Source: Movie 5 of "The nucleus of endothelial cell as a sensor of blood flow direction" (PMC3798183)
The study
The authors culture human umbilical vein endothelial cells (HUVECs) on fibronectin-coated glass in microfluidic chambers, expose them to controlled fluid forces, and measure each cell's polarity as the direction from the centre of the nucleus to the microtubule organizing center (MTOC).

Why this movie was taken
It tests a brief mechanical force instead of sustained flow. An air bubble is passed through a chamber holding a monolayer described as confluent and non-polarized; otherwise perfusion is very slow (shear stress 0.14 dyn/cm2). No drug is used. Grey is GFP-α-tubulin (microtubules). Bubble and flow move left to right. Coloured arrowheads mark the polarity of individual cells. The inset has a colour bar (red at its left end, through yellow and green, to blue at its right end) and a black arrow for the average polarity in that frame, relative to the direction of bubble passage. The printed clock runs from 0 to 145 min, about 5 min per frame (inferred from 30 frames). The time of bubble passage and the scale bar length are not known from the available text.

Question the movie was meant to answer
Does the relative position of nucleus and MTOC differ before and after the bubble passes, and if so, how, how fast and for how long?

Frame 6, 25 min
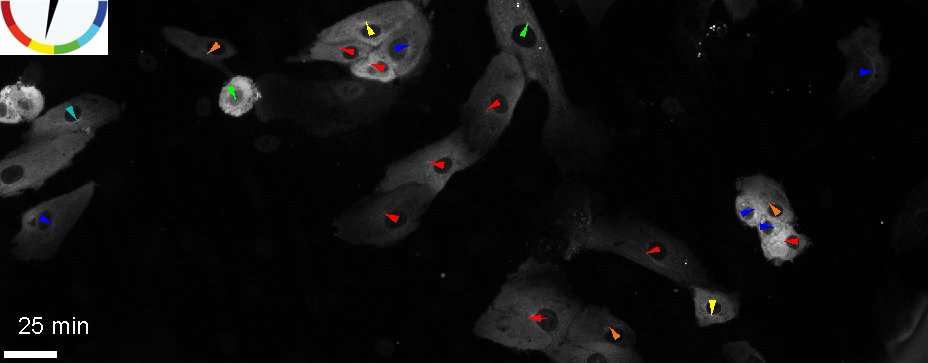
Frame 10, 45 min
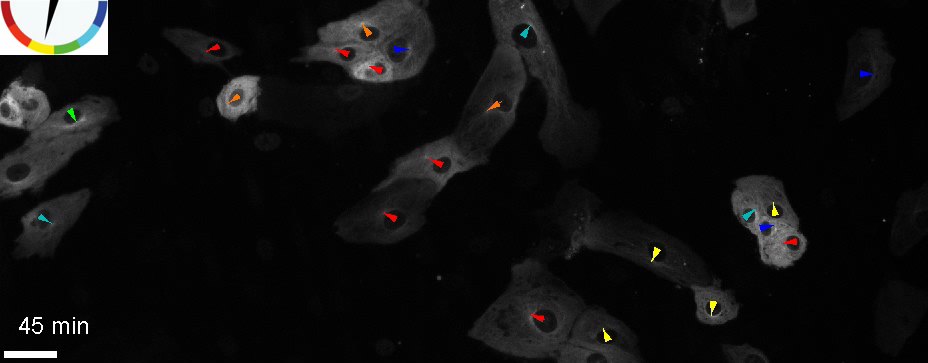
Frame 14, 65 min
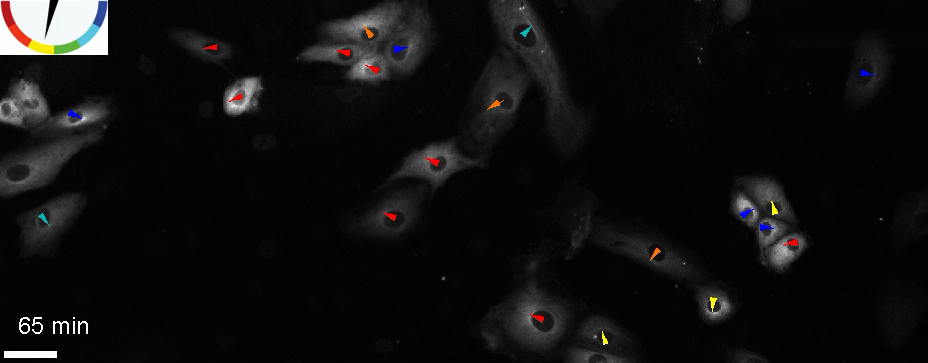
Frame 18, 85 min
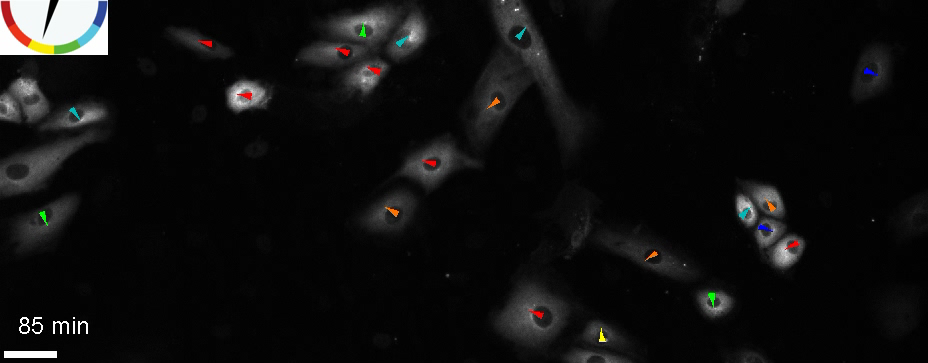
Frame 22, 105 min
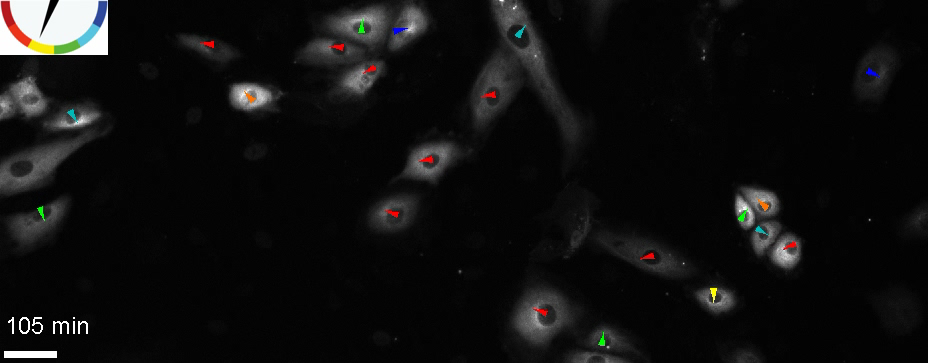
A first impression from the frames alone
Displaced nuclei do not spring back after the apparent release. Frames: the cells thicken and draw in by 65 min, yet MTOCs stay upstream of nuclei to 145 min. Inference: shape recovers while organelle arrangement does not, so the cells keep a memory of a brief force, through re-anchoring or a lack of restoring force. Slow perfusion continues and could support it.

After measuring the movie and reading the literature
Cell polarity outlasts bubble, but nuclei do move
In one movie, 10 of 13 cells whose microtubule centre ended up more upstream of the nucleus after an air bubble arrived still kept that arrangement 50 to 80 minutes after it left, as the authors report, although in two of the four cells where the nucleus was tracked it moved back to or past its starting place.

The tests that would settle the cause cannot be run here: no movie stops perfusion, omits the bubble, or perturbs the cytoskeleton after release. All four other movies show sustained flow or drugs. What follows is one movie of 21 annotated cells.

Endothelial cells under flow tend to hold the microtubule organizing center (MTOC) upstream of the nucleus. Here a bubble supplies the force. Mean polarity rose 19.6 degrees once its front had passed (16 of 21 cells, p=0.0016), changed by 1.3 degrees when it left (p=0.79), and ended 27.8 degrees above baseline (18 of 21, p=0.0001). Of 13 cells that shifted more than 10 degrees, 10 kept the shift and 3 lost it. Persistence is therefore real on average but not universal. Two facts weaken it: polarity was already rising before the front arrived (inset -11 to 1 degree), and the four highlighted cells were upstream-biased beforehand. The broad cell hardly changes angle when the nucleus is fitted independently (67 to 70 degrees).

The title overstates. In 4 of 4 fitted cells the nucleus moves 7 to 11 pixels downstream while the MTOC moves one or two, matching the paper's 8 micrometres. After release, nuclei return to or slightly past their start in 2 of 4 cells, with the MTOC also moving upstream; in the other 2 both drift downstream. Nucleus-MTOC distance falls below its bubble value in 4 of 4. Direction is kept; displacement partly relaxes. Late fits are approximate and the MTOC end is the authors' mark.

Exposure was not momentary. The supplement puts the front at 20 min and departure at 60-65 min, though the push itself is reported as under 5 seconds. 'Shape recovery' at 65 min coincides with the bubble leaving and an optical change; I could not measure cell area.

The main claim is already published. The paper reports persistence for at least an hour in near-zero shear, attributes persistence of flow-induced polarity to absence of rapid restoring mechanisms, and plots a flat bubble-free control in Fig. 4c. That control argues against slow perfusion creating the bias, but not strictly against maintaining it. The legend calls the angle unchanged; the inset creeps from 14 to 23 degrees, not significant per cell (p=0.14).

Elsewhere arrangements recover: centrifuged nuclei return by actin or dynein routes, according to a review, and zebrafish endothelial polarity decays after flow stops.

Verdict: a published result, confirmed on average. Memory and re-anchoring remain inference. The return of position without loss of axis is a detail from two of four cells.

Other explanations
The five rivals overlap, so likelihoods are not meant to sum to one. 
(1) Slow perfusion sustains the bias. For: it continues throughout. Against: the paper's control is flat at the same shear; but controls were not pre-polarized, so maintenance of an existing bias is untested. Likelihood 0.15. 
(2) A second push from the bubble's rear at 60-65 min reinforces the axis. For: the supplement says the bubble left then. Against: no jump in mean beta between frames 13 and 14 (13.6 and 13.6). Likelihood 0.1. 
(3) Active polarization or migration under way, rather than passive retention. For: the inset rises from -11 to 0.7 before the front and from about 14 to 23 deg from 65 to 110 min; in 2 of 4 cells the MTOC moves 7-8 px upstream. Against: late rise not significant per cell (12/21 up, p=0.14); the other 2 of 4 move downstream. Likelihood 0.3 as a contributor. 
(4) Annotation or optical artefact: arrows have nearly fixed length and focus changes at frames 6 and 14. Against: nuclear fits give a late axis of 53-84 deg in the four cells, but the MTOC end is still the authors' mark, so this check is only half independent. Likelihood 0.05. 
(5) Selection of pre-biased cells. True of the four cells; the 21-cell average still rises.

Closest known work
Nearest: PMC3798183 (source, opened): same movie, same persistence, same explanation. What is left as new is only a small detail in 4 cells: position returns in 2 of 4 while the axis is kept. 
PMC6357990 (review, opened): describes Zhu et al. 2017, who displaced nuclei by centrifugation in wound-edge cells and followed their recovery, by actin/SUN2/nesprin-2G when displaced forward and microtubules/dynein when displaced rearward. Same kind of test; nuclei recovered. Primary paper not opened, so restoration of nuclear position is itself known. 
PMC4895482 (opened): zebrafish endothelial Golgi polarity starts to be lost within minutes of stopping blood flow and is reversible. Same axis, opposite persistence, in vivo. 
PMC3473031 (opened): bubble contact with HUVECs causes calcium rise and mitochondrial depolarization; passages read do not report nuclear position. 
PMC7712398 (not opened, abstract opening only): bubble as a stress wave on monolayers. 
PMC4798962 (opened): shear-driven axial polarity; no persistence result in the passages found.

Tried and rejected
Arrow lengths as distance: rejected, mean stays about 12-14 px in every frame; nuclei were fitted separately. Stage drift: centre and right boxes give <=2.7 px in x and <=3.3 px in y; the left box failed at frame 6 (jumped 88 px) and was discarded. Cell area for 'shape recovery': rejected, threshold leaked between touching cells and returned zeros. First nuclear-fit script failed on syntax. Matching the inset to Fig. 4c: inconclusive (figure values read by eye). Other movies as controls: unsuitable. Title search did not return the centrifugation primary paper.

